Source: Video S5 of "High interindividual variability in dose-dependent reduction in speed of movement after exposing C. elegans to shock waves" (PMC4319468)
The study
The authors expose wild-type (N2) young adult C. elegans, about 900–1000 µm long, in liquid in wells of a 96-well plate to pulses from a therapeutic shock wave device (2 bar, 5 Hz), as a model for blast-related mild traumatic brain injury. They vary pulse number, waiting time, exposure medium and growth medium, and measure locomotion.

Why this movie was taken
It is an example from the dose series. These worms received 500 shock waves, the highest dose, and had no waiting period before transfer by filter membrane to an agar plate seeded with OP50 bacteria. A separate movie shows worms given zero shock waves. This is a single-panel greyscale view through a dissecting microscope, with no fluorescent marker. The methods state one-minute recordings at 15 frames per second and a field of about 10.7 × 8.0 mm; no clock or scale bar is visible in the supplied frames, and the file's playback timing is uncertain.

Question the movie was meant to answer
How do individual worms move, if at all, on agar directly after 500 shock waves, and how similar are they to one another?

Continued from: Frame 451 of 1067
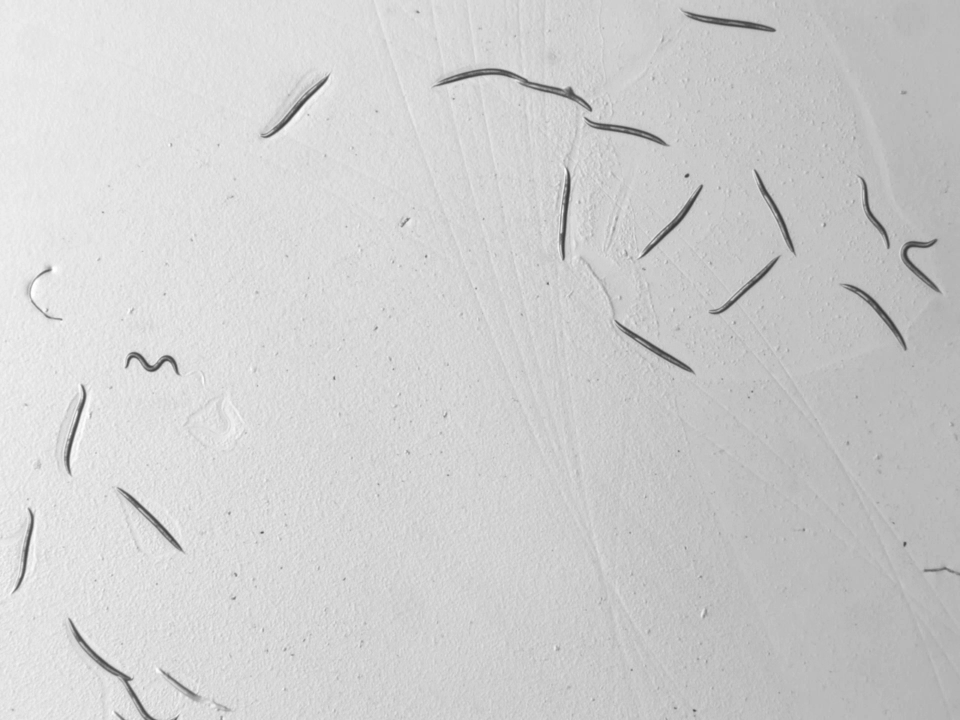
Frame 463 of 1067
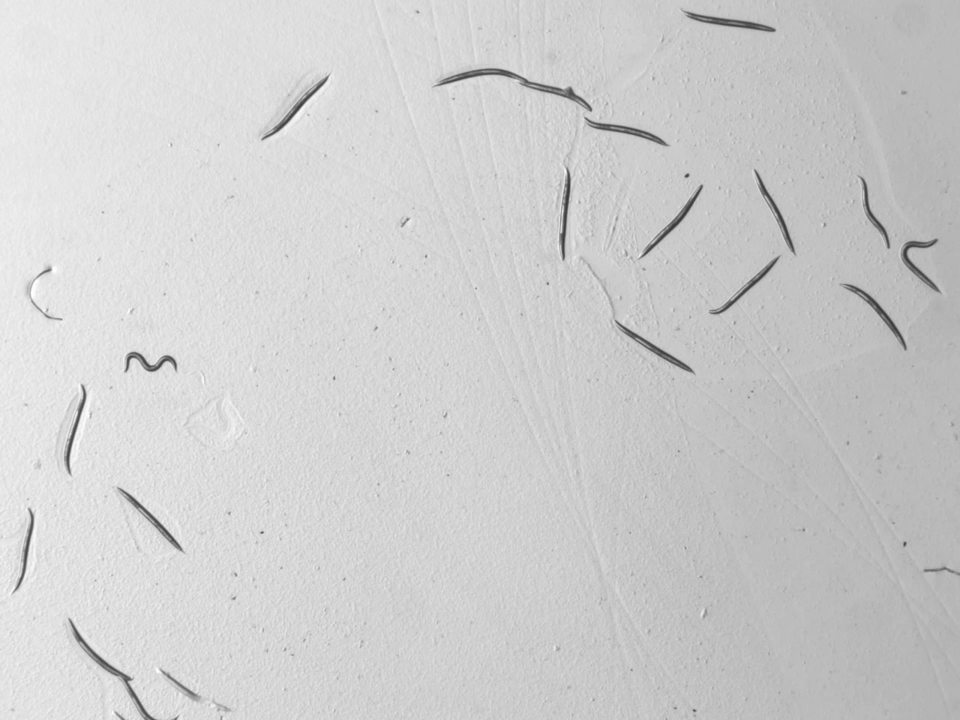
The isolated worm ends its latest flex: the curled tip opens around the middle of the interval and then stays nearly straight, while the rest of the body remains still. Counting from before the last two notes, this curl lasted at least about half a second at the nominal frame rate. The tip does not clearly swing to the opposite side, so the muscle that bent it probably relaxed and the pressurised, elastic cuticle sprang back, though weak contraction of the opposing muscle could also help. Relaxation after each curl argues against a fixed contracture at that end and favours intermittent activation.

The crawling worm keeps moving forward, gaining roughly one-twentieth of a body length as its leading tip lengthens the newest bend and its trailing end withdraws along the old path. Its forward drive therefore persists at a low level. The hooked worm and the others do not visibly move.

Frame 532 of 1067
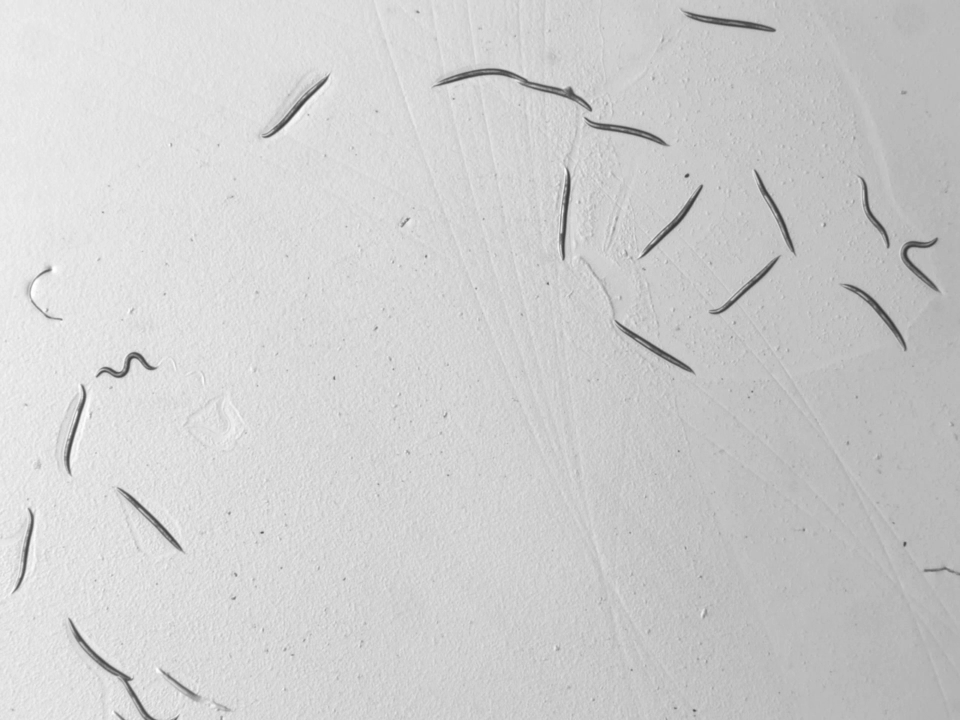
The crawling worm recovers from its slow phase and advances a little over a third of a body length without a reversal, roughly regaining its earlier pace. The leading end sweeps one way and then the other, adding a shallower new bend, so front-end muscle is still alternating. The rear withdraws through the older bends and leaves a groove. Forward drive therefore fluctuates, but its rhythm does not progressively fail.

The isolated worm curls the same tip again about halfway through and holds it to the end, with no spread into the body. This repeat after relaxation strengthens the case for intermittent local activation.

The others, including the hooked worm, do not move. The straight worms are at least as long as the crawler measured along its curves, which favours slack muscle over body-wide hypercontraction, although the crawler may simply be smaller. The crawler is nearing one still worm's tip but does not visibly touch it.

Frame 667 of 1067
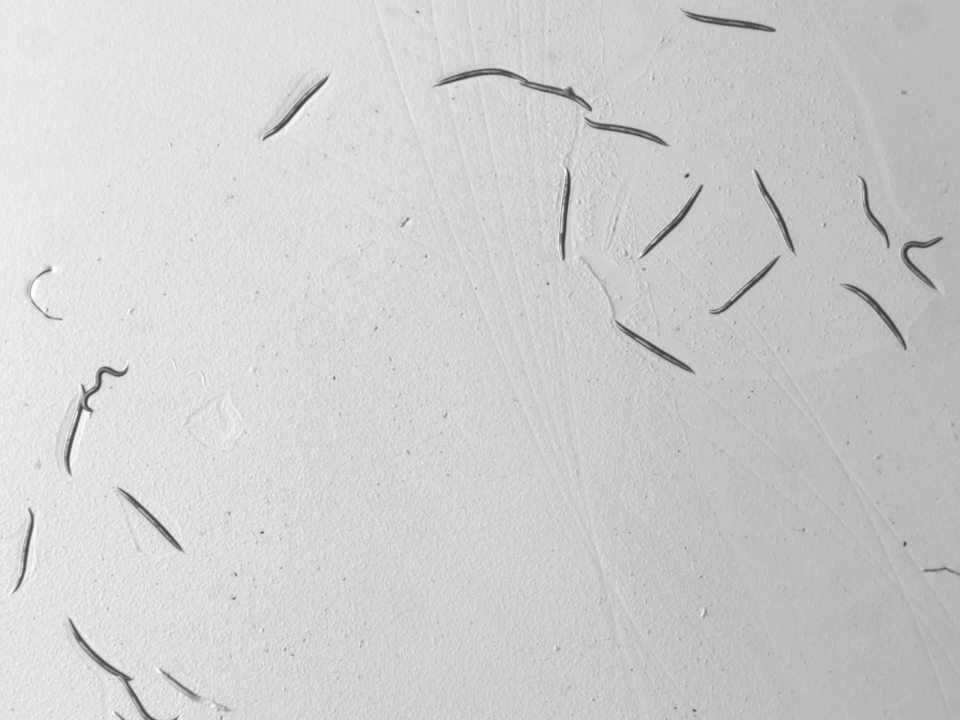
The crawling worm now tests its neighbour by accident. Just before the middle of the interval its leading end reaches the still worm's tip, then slides alongside it and hooks. It keeps its bends and does not reverse, though after contact it slows by more than a third, for a total of roughly half a body length. A head-on nose touch normally triggers reversal through neurons such as ASH and FLP [PMC3145979]; this glancing contact with a soft body may have been too weak, or its sensory response may be reduced.

The touched worm neither withdraws nor bends. Touch at either end of a healthy worm usually evokes movement through mechanosensory neurons and command interneurons, so a simple pause is now less likely for this animal, but paralysis and death still look the same.

The hooked worm keeps sliding along its bend by about four hundredths of its length, and its short-arm tip, bent away from the long arm before, straightens. This relaxation after a slow bend is what a very sluggish head swing would look like. The isolated worm's tip straightens around the middle and stays so, another relaxation without a body wave. Two neighbours of the hooked worm show only faint tip flexes; the rest stay still.

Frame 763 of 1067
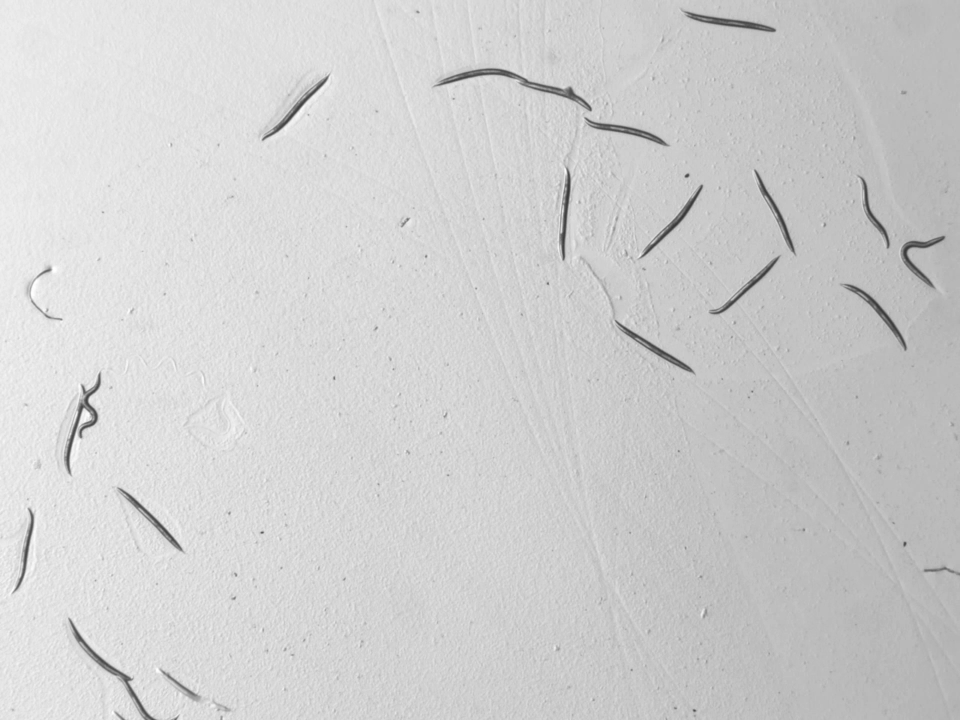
The crawling worm carries its rhythm past the neighbour it bumped into. It gains roughly 0.4 of a body length without a reversal, a faster pace per frame than over the previous interval, so the slowing after contact was temporary. Its leading end arcs away from the still worm, then curls back toward that worm's flank, completing a new crest. The older bends stay almost fixed and the rear withdraws along the groove, as expected if each bend is still passed rearward.

The touched worm neither bends nor withdraws, although the crawler's body slides against its end throughout. This sustained contact weakens the idea of a simple pause further. Its failure could lie in touch sensing, motor circuit or muscle, and death remains possible. It is not pushed aside either, probably because the water film holds it to the agar.

The isolated worm curls its tip fully around the middle of the interval and releases it after a second or two, with briefer partial flexes before and after, so its local activity comes in bouts of varying length. The hooked worm slips a few hundredths of its length around its bend, supporting slow residual movement. The rest show at most a faint tip change.

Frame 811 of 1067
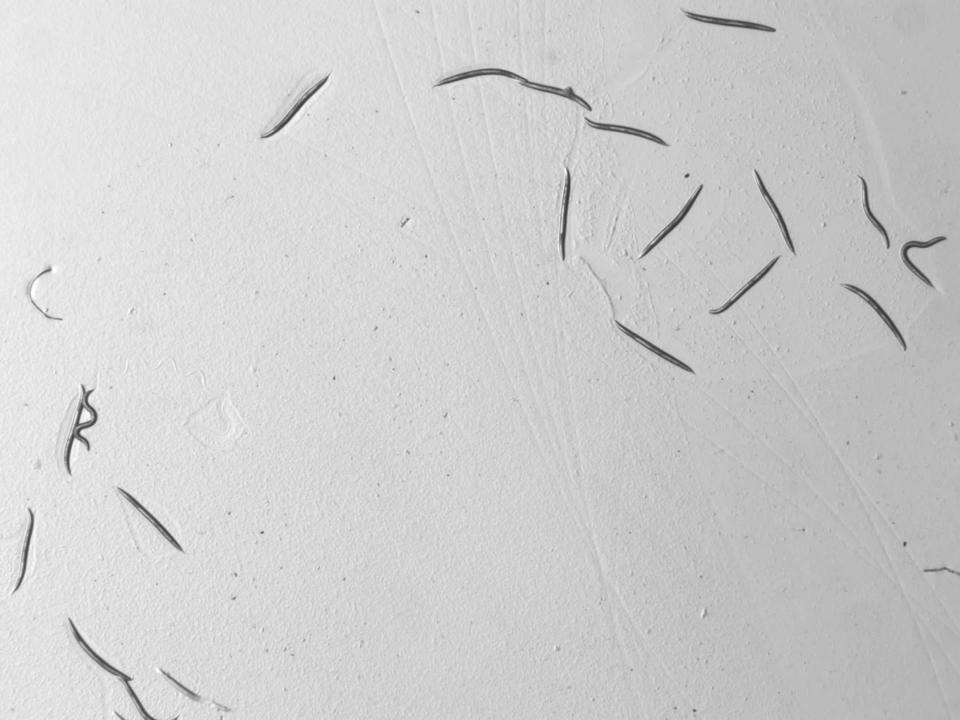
The crawling worm keeps its motor rhythm steady against an obstacle, advancing roughly a fifth to a quarter of a body length without a pause or reversal, at about its earlier pace. Its leading tip comes up to the still worm's flank, then swings away, leaving a new crest against that flank while the rear withdraws along the groove. Opposing muscles therefore still alternate, and repeated light contact does not trigger backing.

The touched worm is now contacted partway along its body as well as at its end, yet shows no bend or withdrawal. Touch receptor neurons normally run along the body wall and can trigger escape, so failure at one damaged tip is a less likely explanation. A wider sensory or motor failure, or death, remains possible.

The isolated worm's tip, straight at first, curls again in the second half and stays curled, with no wave entering its body. This is further intermittent, local activation. The hooked worm's leading tip now tilts slightly toward the long arm, the opposite way to its earlier bend, so its front end is probably alternating sides very slowly. The others do not clearly move.

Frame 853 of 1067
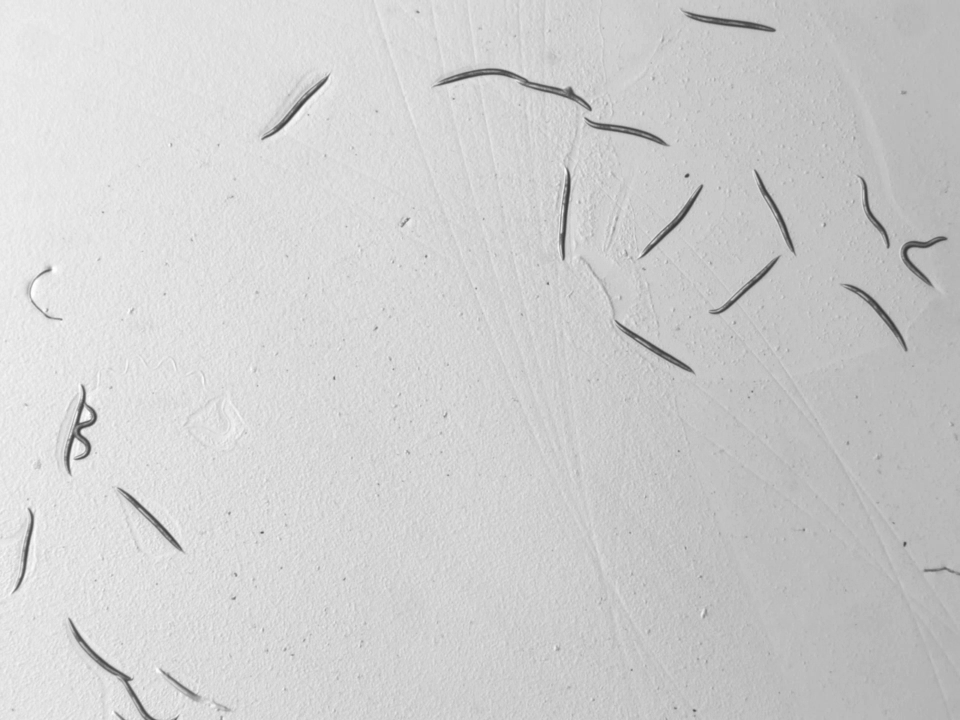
The crawling worm adds a further half-wave, so its motor circuit keeps alternating opposing muscles while the body lies against its neighbour. Its leading end first extends away from the last crest, then sweeps round and curls back toward the still worm's flank, while its rear is drawn off the older groove and along the still worm's end. It gains roughly a fifth of a body length at about the previous pace, without reversing. The crests touching the neighbour stay in place, so that body may serve as a firm edge to push against, though agar grip alone could also explain this.

The touched worm still neither bends nor withdraws, which again argues against a simple pause but cannot separate paralysis from death.

The isolated worm's curled tip opens near the middle, seems to re-curl briefly, then ends straight. If real, that quick repeat shows its local muscle can still relax and reactivate, with no wave entering the body. The hooked worm shifts at most very slightly; the others stay still.

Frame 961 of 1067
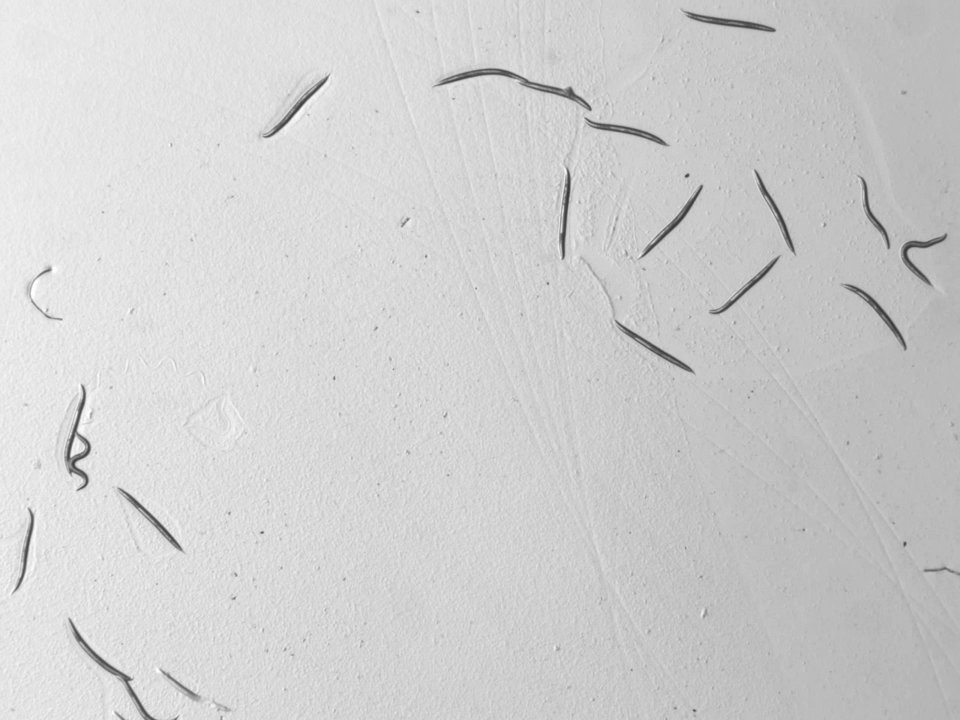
The crawling worm sustains its rhythm along the whole length of its still neighbour, gaining nearly half a body length at about its earlier pace without reversing. Its leading end turns in against the flank, swings away near the neighbour's far end, then passes beyond it and hooks again. The rear rounds the oldest crest and is drawn in along the flank, while the crests between hardly shift, so each bend is still passed rearward with little slip.

The neighbour has now been contacted near both ends and at its middle, yet shows no bend or withdrawal. Separate anterior (ALM, AVM) and posterior (PLM) touch neurons normally cover these regions, so loss of one sensory field would not explain its silence. Failure downstream, broader damage or death fits better, though the contact may simply be too gentle.

The isolated worm curls the same tip again about a fifth of the way through, opens it partway for a moment, then holds it curled, still without a body wave. The hooked worm's leading tip swings back to bend away from its long arm, completing a slow side-to-side cycle while the body creeps forward. Its two cluster neighbours flex a tip faintly; most of the rest stay still.

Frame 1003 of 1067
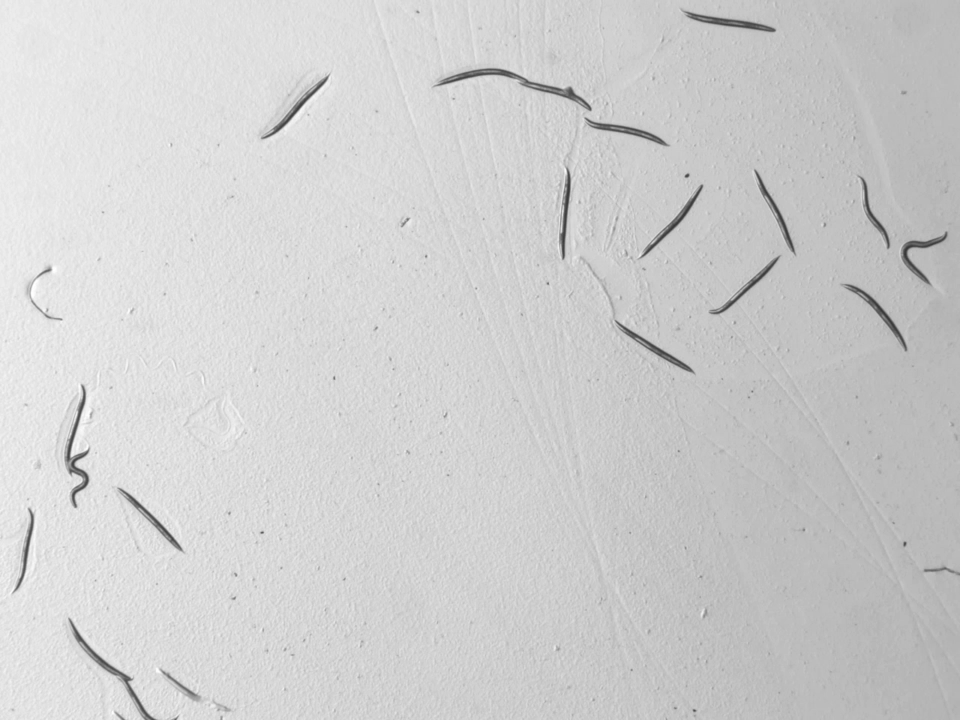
The crawling worm passes its neighbour's far end slightly faster than before, so its motor rhythm does not depend on having that body to push against. It gains about a quarter of a body length without a pause or reversal. Its leading end straightens out of its hook onto open agar and begins to curve the opposite way, while the rear leaves the neighbour's upper flank and follows round the older crest. With the front now clear, the agar alone must be enough to support thrust there, which weakens my earlier idea that the neighbour served as a needed edge.

The neighbour shows no delayed bend or withdrawal as contact along its flank is released, so its unresponsiveness outlasts the touch; paralysis and death remain open.

The isolated worm's tip opens just before the end, another relaxation after local contraction with no body wave. The hooked worm's leading tip bends farther away from its long arm and its rear draws in by about two hundredths of a body length, so it is still creeping forward. The rest show at most a faint tip flex.

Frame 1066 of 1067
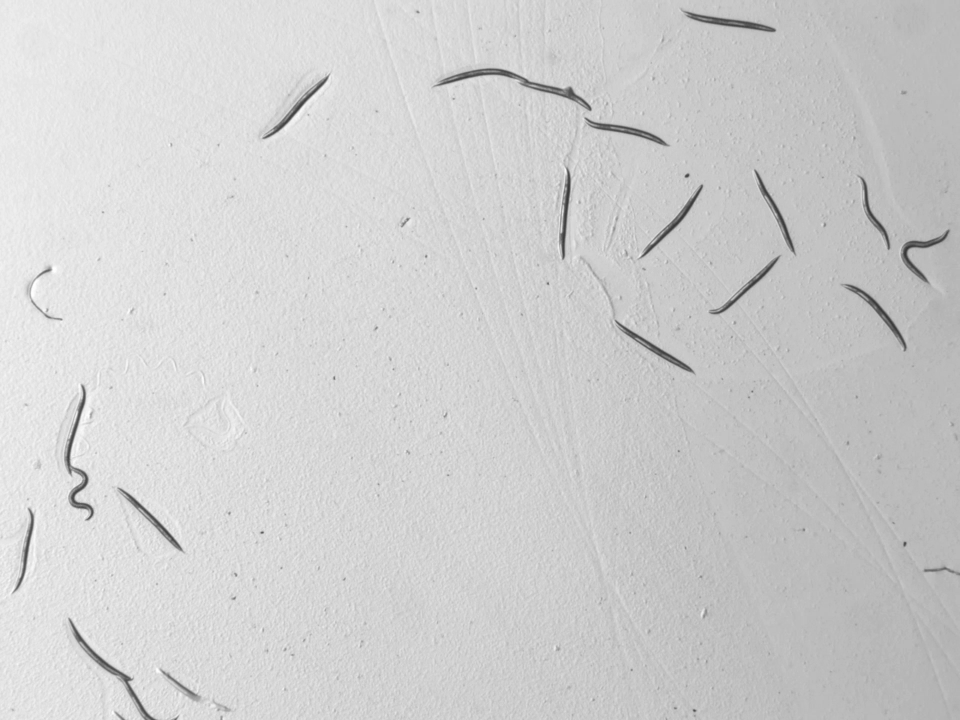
The crawling worm is still producing a coordinated forward-type rhythm when the movie ends, so at least one animal keeps a well-working motor circuit directly after 500 shock waves. Its leading tip swings out to one side, then turns over and hooks back the other way, building a fresh half-wave on open agar. Meanwhile its rear slips round the oldest crest until only its tip lies by the neighbour's end. It gains roughly 0.3 body lengths at about its usual pace, with no pause or reversal.

The neighbour never responds, even now that the crawler has almost left it. The isolated worm curls its tip again soon after the start, holds it unevenly and lets it open near the end. The hooked worm slips another two hundredths or so of its length along its bend, with its front still curved away. Two worms beside it flex a tip slightly, by roughly a fiftieth of a body length.

The same dose therefore leaves animals in graded states: one crawls steadily, one creeps with very slow bends, at least three only flex a tip and most show no movement. Uneven exposure or individual susceptibility could explain this. Telling paralysis from death would need later recovery or stronger stimulation, and blaming the shocks needs the zero-shock comparison.

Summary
Crawling needs motor neurons to alternate contraction of opposing body-wall muscles and pass each bend along the worm. Directly after 500 shock waves, one of about 20 worms sustained this cycle at an appreciable speed. Times assume 15 fps. It slowed by about a third to a half at about 11–14 s, 28–30 s and again after meeting an immobile neighbour at about 40 s, recovered each time, and had almost left that neighbour by 71 s. Altogether it advanced a little over four body lengths without a reversal, blunter end first, so probably head first.

The hooked worm also crawled, far more slowly. Between frames 1 and 1066 its short arm lengthened and its long arm shortened by about a quarter of a body length while the main bend stayed in place. Its leading tip bent away from the long arm until about frame 391, tilted slightly the other way by about 853, and bent away again by about 1003. The isolated worm repeatedly curled and relaxed one tip, from brief flicks to holds of several seconds, without a body wave. At least two worms beside the hooked one flexed a tip faintly. The others stayed nearly straight or gently curved and visibly still, perhaps paralysed or dead.

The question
The movie answers this well for movement on this plate. Most worms do not visibly move, and the animals differ in degree: one crawls steadily (frames 1, 244, 448, 763 and 1066), one creeps with slow bends (compare frames 1, 391, 811 and 1066), one flexes a tip clearly (curled at 244, 448 and 961, straighter at 391 and 763), and at least two flex a tip faintly (for example about frame 1041). The immobile majority look much alike in posture.

The paper's other movies help with cause. With zero shock waves, all but one of about 15 worms hold S-shaped postures and crawl, so the straight, still posture is not the usual state of untreated worms in this assay. If frame rates match, the crawler here moves at roughly half the typical rate there, overlapping the slowest controls. In the movie taken 180 minutes after 500 shock waves, five of eight worms crawl, so the immobility is probably reversible for many, although these are different animals. This movie alone cannot show which still worms are paralysed and which dead. Exact speeds remain uncertain, and one plate per condition cannot give reliable proportions.

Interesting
First, the hooked worm's front end swings side to side over roughly 40 s at 15 fps, many times slower than ordinary crawling bends, while it creeps around one fixed hook. Weak or slow wave generation could explain this; passive drag is unlikely because the tip changes sides. I am confident of the motion and unsure of the cause. Longer tracking with calcium imaging of motor neurons and muscle would test it.

Second, the isolated worm's activity stays at one tip. That tip is blunter than the other, so it is probably the head. Head circuits may survive while coupling to the body fails, or body muscle may not respond. The fainter tip flexes in neighbours suggest that local activity of this kind is commoner than it first looks. Higher magnification, plus optogenetic activation of motor neurons or muscle separately, would locate the failure.

Third, the crawler never reverses, even on contact, and its neighbour never responds. Touch sensing or escape could be impaired, but gentle contact or normal variation could explain both. Confidence is low with one pair. Calibrated anterior, posterior and harsh touch in shocked and sham worms, repeated during recovery, would test this and help identify dead animals.

